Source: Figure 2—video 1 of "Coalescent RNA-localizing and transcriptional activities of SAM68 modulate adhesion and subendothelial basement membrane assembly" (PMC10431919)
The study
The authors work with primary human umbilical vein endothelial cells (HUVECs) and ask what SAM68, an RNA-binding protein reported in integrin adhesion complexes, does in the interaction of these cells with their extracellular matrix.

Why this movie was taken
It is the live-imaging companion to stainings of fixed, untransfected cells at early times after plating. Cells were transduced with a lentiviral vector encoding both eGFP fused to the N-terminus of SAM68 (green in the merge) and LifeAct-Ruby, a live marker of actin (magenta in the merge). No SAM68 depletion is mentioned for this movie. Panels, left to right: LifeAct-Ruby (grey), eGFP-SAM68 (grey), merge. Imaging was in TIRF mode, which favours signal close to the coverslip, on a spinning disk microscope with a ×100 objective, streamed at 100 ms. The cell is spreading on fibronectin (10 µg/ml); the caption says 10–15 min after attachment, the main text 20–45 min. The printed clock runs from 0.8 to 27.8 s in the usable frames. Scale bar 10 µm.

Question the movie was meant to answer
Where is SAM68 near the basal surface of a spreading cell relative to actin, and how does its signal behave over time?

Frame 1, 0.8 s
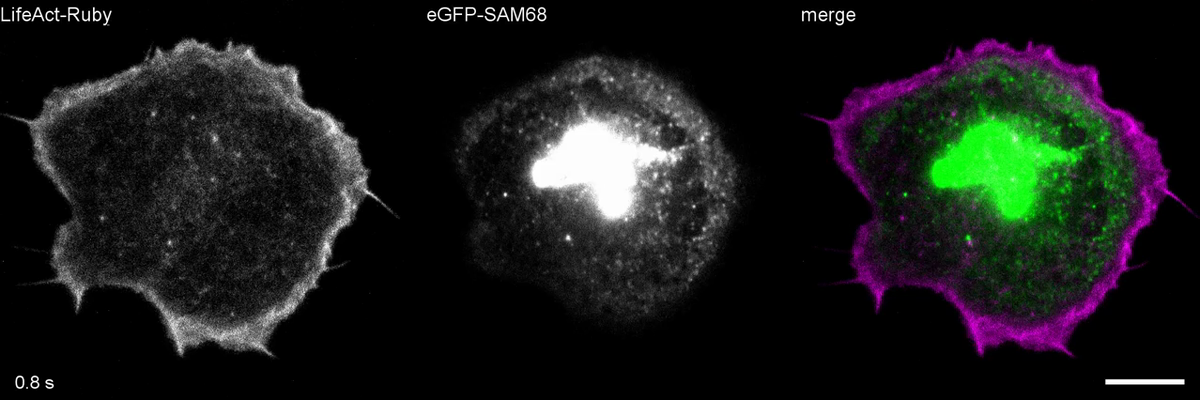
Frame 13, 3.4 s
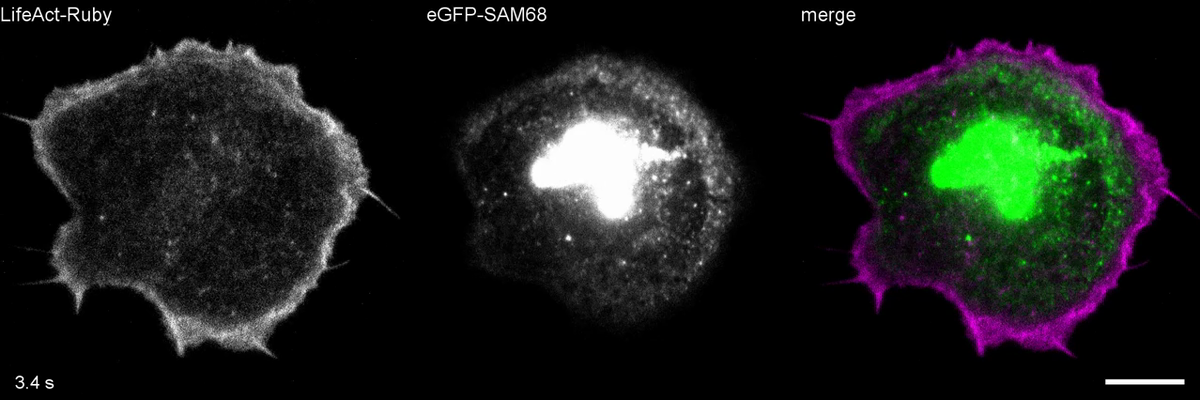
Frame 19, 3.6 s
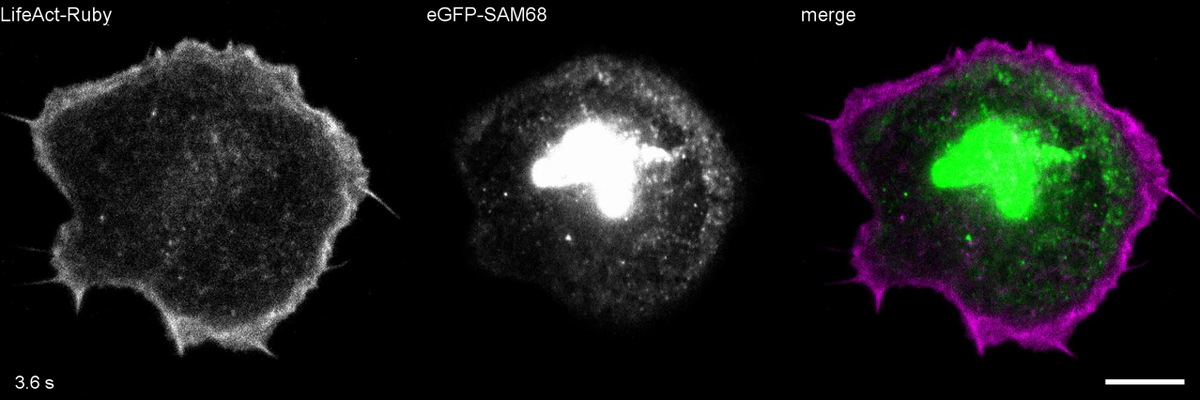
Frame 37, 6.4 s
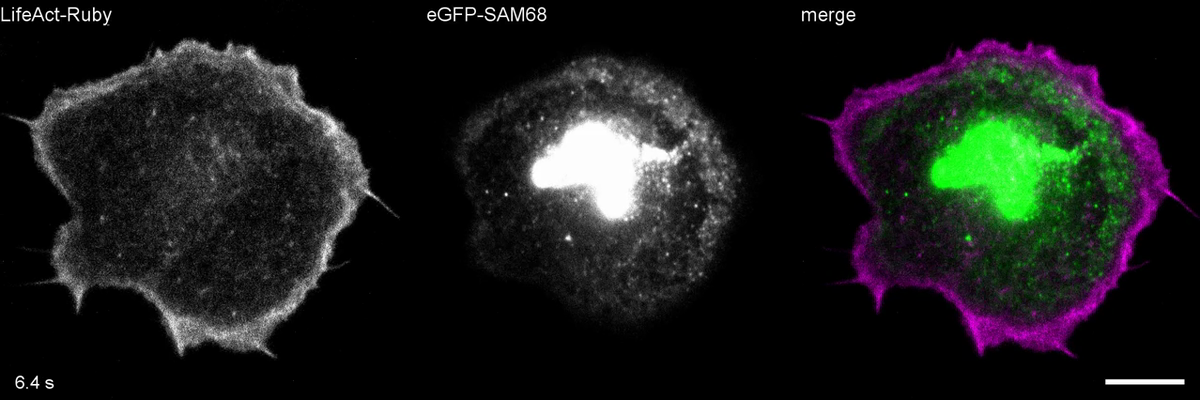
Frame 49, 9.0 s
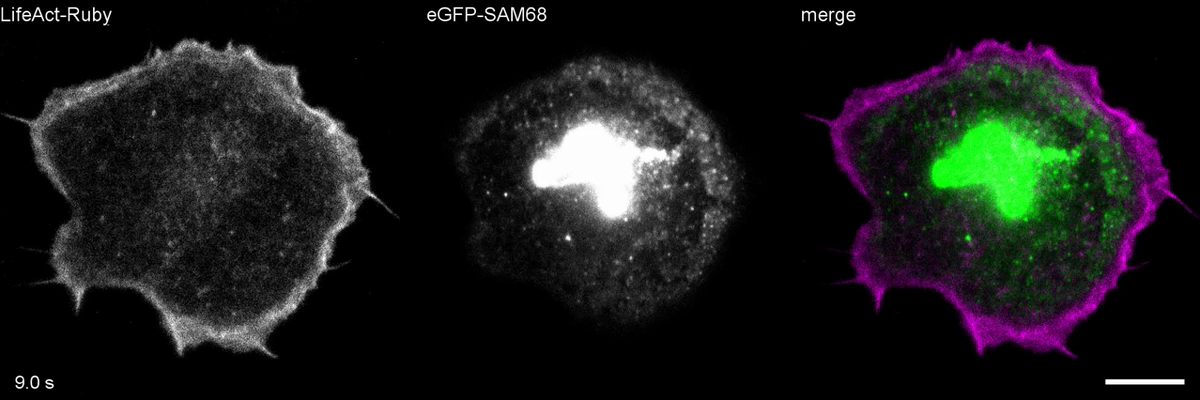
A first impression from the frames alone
Two regional populations of basal SAM68 particles: fast-exchanging in the arc, persistent on the poor side. Seen in frames: allowing for chance matches, my notes give about 60% of arc puncta keeping position over 0.2 s, about 20% over 2.4 s and about 5% across the movie. On the poor side the values are about 90%, 77% and 54%. Established: cytoplasmic RNA-protein particles generally diffuse slowly, and bound ones pause. Inference: the same protein may be in two states, mobile particles (perhaps RNA-containing) on the rich side and tethered or very large ones on the poor side. Rival explanations are crowding and misidentification in the dense arc, easier detection of only the brightest spots on a dark background, thicker cytoplasm on the arc side, or aggregates.

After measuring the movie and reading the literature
Moving SAM68 dots crowd one cell edge
In the one spreading endothelial cell filmed, dots of the RNA-binding protein SAM68 mostly move or vanish within seconds on one side and mostly stay put on the other; over about 2 to 20 seconds the SAM68-rich side shows no shortage of lasting dots per area, so the difference looks like an added crowd of short-lived dots, though why they gather there is untested.

The tests that would settle this cannot be run: there is one cell, one movie, and no adhesion, RNA or inert-particle marker. One test came out against my reading: at the longest interval (25.5-27.1 s, six frame pairs) bright lasting dots remain only on the SAM68-poor side.

What is seen is a real difference. The file holds 24 distinct images. With drift corrected, equal contrast and chance subtracted, 53% of dots in the SAM68-rich arc stay in place over 0.2 s, 15% over 2.4 s and 11% over 11 s. On the poor side the values are 88%, 60% and 36%, with or without its three brightest spots. The reader's higher poor-side values describe only the brightest dots.

Crowding explains part. Real poor-side dots pasted into the arc lost much of their apparent persistence when faint but mostly kept it when bright. Fixed synthetic dots were re-found in 91-97% at 2.4 s, real bright arc dots in 20%. The gap also survives matching for background and dot density.

Counting per area changes the interpretation. Bright dots that last 2.4 s number 2.3 per 100 µm² in the arc and 1.6 on the poor side; at 19 s, 1.0 and 0.8. Dots that do not last number 13.3 and 0.4 at 2.4 s. So between 2 and 19 s the poor side does not own the lasting dots; it lacks the short-lived ones. Laying the arc's fluctuating signal over poor-side images lowered persistence to arc-like values or below, so added moving material is sufficient, though not proven to be the cause.

The limits are serious. Bright lasting dots on the poor side are three objects, and two of them wander. High-occupancy sites number seven there against two in the arc, mostly faint ones that the arc would hide. At equal background the poor side is still steadier, so slower motion there remains possible. The brightest fixed spot may be an aggregate.

The cause is untested. LifeAct is 1.75 times higher in the arc and SAM68 3.3 times, so thicker or closer cytoplasm may contribute.

The paper already calls peripheral particles 'extremely motile' but does not track them or mention lasting ones; Figures 2, 3, 4, 8 and 9 do not show this. The nearest measurement opened is beta-actin mRNA, which slows near focal adhesions. What is left as new is the regional mix for SAM68, in one overexpressing cell.

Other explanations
Rivals are not all exclusive, so the figures do not sum to 100.
1. Crowding/misidentification as the whole cause (10%). For: pasting real dim poor-side spots (DoG 10-14) into the arc cuts 2.4-s persistence from 0.64-0.96 to 0.42-0.51, so it matters for dim spots. Against: three pasted bright spots keep 1.00, 0.55 and 0.88, a fourth falls from 1.00 to 0.79; fixed synthetic spots of DoG 26-39 are re-found in 0.91-0.97 at 2.4 s, real arc spots of DoG 28-45 in 0.20.
2. Only the brightest spots are seen on a dark background: rejected as sole cause; the gap holds in all five matched contrast bands at 0.2 and 2.4 s.
3. Thicker or closer cytoplasm in the arc (40%, as physical reason for the excess; compatible with the mixture): LifeAct is 1.75x higher there, SAM68 3.3x. LifeAct is not a volume marker; undecided.
4. A tethered population specific to the poor side (15%). For: only the poor side keeps bright puncta to 26-27 s (6 frame pairs) and it has more high-occupancy sites. Against: similar density to 19-23 s; two of three brightest wander.
5. Overexpression aggregates (40% for the brightest spot at 212,168, present and fixed in 24 of 24 frames). Poor-side lasting sites show no LifeAct excess over random places (7 sites, p=0.33), so bleed-through is not supported.
6. Same particles moving more slowly on the poor side (25%): 0.109 vs 0.245 µm per 0.2 s for DoG 12-18, but poor-side dim spots pasted into the arc already read 0.16-0.17; matched-background persistence favours this or a true regional mix.

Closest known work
PMC10431919 (opened): same movie; peripheral particles called extremely motile, unquantified. New here: lasting puncta, their density against moving ones, and the difference between sides. PMC4764586 (opened, passages): nearest known measurement; TIRF tracking of beta-actin mRNA in fibroblasts, two components (about 0.4 and 0.1 µm²/s), the fast fraction falling from 60% to 50% near focal adhesions. Same: fast/slow mixture of RNA particles varying by place. Differs: RNA, not SAM68 protein; adhesions marked; slower near adhesions, whereas here the edge arc is rich in short-lived dots. Abstract only: PMC10027447 (yeast GEMs, broad spread of diffusion rates of inert particles), PMC7904728 (SAM68 poorly soluble in vitro), PMC5638855 (RNA localisation in protrusions). Nothing on regional SAM68 mobility found in these searches.

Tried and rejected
Repeated frames/clock: collapsed. Drift: corrected, gap stays. Contrast bias: matched bands. Three bright spots: no effect on the DoG 12-28 fractions, but they carry the bright poor-side density. Crowding: synthetic and real-spot transplants. Background and density matching: came out against dilution as the only factor. Mixture overlay: supports sufficiency. Longest lag: against equal lasting density. Region changes, poor side cut to x<170: 2-19 s result unchanged. LifeAct coincidence: none at lasting sites; averaged over all poor-side puncta LifeAct is slightly below shifted positions (-0.60 vs -0.06), unexplained. Dark crescent beside the arc as dark-background control: 0.28 at 2.4 s, unlike the poor side. Darkest class (10-20 counts): poor and non-poor alike, 0.57 vs 0.58, but only 14 non-poor tiles, outside the arc. Not possible: a second cell, an adhesion or RNA marker, inert particles, the raw 100 ms stream, a diffusion coefficient (too few 0.4-s intervals).

